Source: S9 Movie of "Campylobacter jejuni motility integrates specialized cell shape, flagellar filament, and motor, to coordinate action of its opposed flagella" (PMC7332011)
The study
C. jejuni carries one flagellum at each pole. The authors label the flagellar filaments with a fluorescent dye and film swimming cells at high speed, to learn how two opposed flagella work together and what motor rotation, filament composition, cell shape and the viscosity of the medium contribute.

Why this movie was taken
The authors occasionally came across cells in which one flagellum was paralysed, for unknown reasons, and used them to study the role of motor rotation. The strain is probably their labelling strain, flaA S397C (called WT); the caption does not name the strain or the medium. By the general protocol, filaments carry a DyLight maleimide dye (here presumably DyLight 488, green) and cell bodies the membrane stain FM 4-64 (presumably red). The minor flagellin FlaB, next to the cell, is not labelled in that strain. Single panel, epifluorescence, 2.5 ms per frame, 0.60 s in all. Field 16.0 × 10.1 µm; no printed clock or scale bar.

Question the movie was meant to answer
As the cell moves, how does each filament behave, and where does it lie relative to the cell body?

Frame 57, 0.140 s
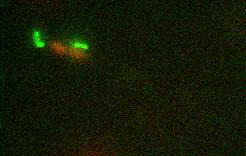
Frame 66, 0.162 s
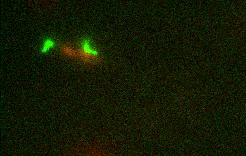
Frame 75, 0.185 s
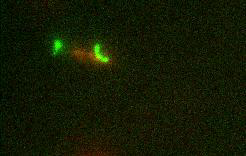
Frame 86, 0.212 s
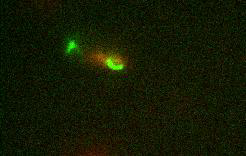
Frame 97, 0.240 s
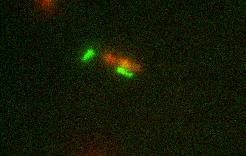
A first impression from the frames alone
The paralysed filament turns at only about a tenth of the body's apparent roll rate, so its rotor seems nearly free. The filament repeats flat, elbow and oblique crossing after about 0.25 s (0.152-0.205 s, then 0.395-0.463 s), while the body's lobes repeat in about 20 ms. A jammed rotor should carry a stiff filament round with the body. Instead the filament is almost still in the fluid, so the body spins past it. If it is passive, the ratio of the two rates measures how weak bearing or hook friction is relative to filament drag, which a paralysed cell would report without any manipulation. That would point to a motor lacking stator drive and not a locked one; in other bacteria, rotors lacking stators can turn freely. Weak active rotation that nearly cancels body roll remains possible.

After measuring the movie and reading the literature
One paralysed flagellum's motor slips, not locked
In one swimming Campylobacter cell whose front flagellum is dead, the body rolled about 50 times a second while that flagellum went round only about 4 times a second, apparently in the same direction, so its motor does not seem to be locked to the body.

This rests on one cell and about one and a half turns of its dead flagellum. The decisive tests (varied viscosity, stator mutants, a blocked rotor, 3D imaging, a second paralysed cell) could not be run, and one measurement, the filament's apparent handedness, does not fit.

The authors used the movie to show that a paralysed flagellum does not wrap, and left open whether such flagella are defective, braked or declutched.

What is seen: the body is a rolling helix at about 51 Hz, with crests travelling backward. The trailing flagellum turns at about 130-150 Hz. The leading filament, bent back beside the body, crosses the axis at frames 83, 136 and 188 and fits a 3.8 Hz sine. In frames 57-213 the body turns about 20 times and the filament about 1.5, a ratio near 1/13.

The first reader asked for the sense of rotation. Focus gives it without assuming handedness, because an object off the focal plane is sharper on one side of its turn. The body gives +90 degrees in all overlapping samples. The trailing filament gives the opposite sign in six of seven windows, as a propeller should; the seventh has almost no modulation. The leading filament gives about +130 degrees, the body's sense. That depends mostly on one clear crossing; the second is faint. Against it, the filament's tilt on the focal side looks right-handed, whereas the paper's filaments are left-handed. The filament is short and stands off the axis, so this is not decisive, and I put the same sense at about 80%.

What is inferred: the flagellum slips about 47 turns a second relative to the body, so a rotor that carries its filament round is excluded. A locked rotor with a universal-joint hook would flip the bend every 20 ms; the elbow keeps its side for about one roll. A wiggle of about 8 degrees near 50 Hz leaves some room for that rival, though it is clear in one of two windows and may be bleed-through. Weak drive and slip in a damaged hook remain possible.

The ratio does not measure friction: swirl from the body could alone turn the filament at several hertz. Nor are absent stators shown.

Other movies give only rough context. Nearest known work turned stator-free Salmonella rotors by outside torque; Rhodobacter's stopped motor is locked. What is new is the measured slip in one C. jejuni cell.

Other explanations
1. Locked rotor, filament carried rigidly: predicts about 51 Hz orbit; seen 3.8 Hz. <3%.
2. Locked rotor, bent hook as universal joint, filament spinning about its own axis at body rate: predicts the bend flips every 20 ms. The elbow keeps its side over about one roll. But the ±8 deg wiggle near 50 Hz is what a small remnant of such spin might look like, and the odd handedness shows the 3D shape is not understood. My view that flow is too weak to impose the bend is a hand estimate from general stiffness values, not a tool result. About 10%.
3. Weak active drive nearly cancelling body roll: needs fine tuning for 0.4 s; disfavoured by the same sense, but a small drive cannot be excluded, and the sense itself is about 80% sure. About 12%.
4. Slip in a damaged hook or hook-filament junction rather than in the motor: indistinguishable here. About 10%.
5. Aliasing near 400 Hz: motion is smooth frame to frame and the paper gives about 100 Hz motors. <1%.
6. Body wobble instead of roll: rejected by linear phase and quadrature focus signal.

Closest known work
Nearest: PMC8163892 (passages opened). Same: a Salmonella rotor emptied of stators can be turned by outside torque (electrorotation), and turning in either direction promotes stator rebinding. Differs: here the swimmer's own body roll does the turning, in C. jejuni, and stator loss is not shown.
PMC9198570 (passages opened): same lock-or-free question in Rhodobacter sphaeroides; opposite answer, locked, needing 2-3 times stall torque.
PMC3000366 (passages opened): Bacillus EpsE as a 'clutch' on FliG; passages read contain no swimming cell with one dead motor.
PMC6158295 (passages opened): H. suis swimming with one inactive extended bundle; the body hardly rotated, so slip was not tested.
PMC6686046 (passages opened): FlgX protects C. jejuni stators; one possible, untested route to stator loss.
PMC8203827 (search abstract only): c-di-GMP brakes and clutches.
LEFT AS NEW: a measured body-to-filament slip in one C. jejuni cell, bearing on the brake-or-clutch question its source paper leaves open. No direct precedent in searches 25-32 and 40, which cover only titles and abstracts of open papers.

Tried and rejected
Sense from the leading filament's tilt: it looks right-handed on the focal side, against the known left-handed filament; kept as evidence against, not explained (the filament is short, bent, and stands about 1 µm off the axis). Ratio as a friction measurement: rejected, swirl alone is large enough. First 51 Hz search in the leading filament: nothing; a later one found a small wiggle, clear in one of two windows. S5 as a clean control: rejected, bleed-through and inconsistent bins before the switch. A direct precedent: none found.

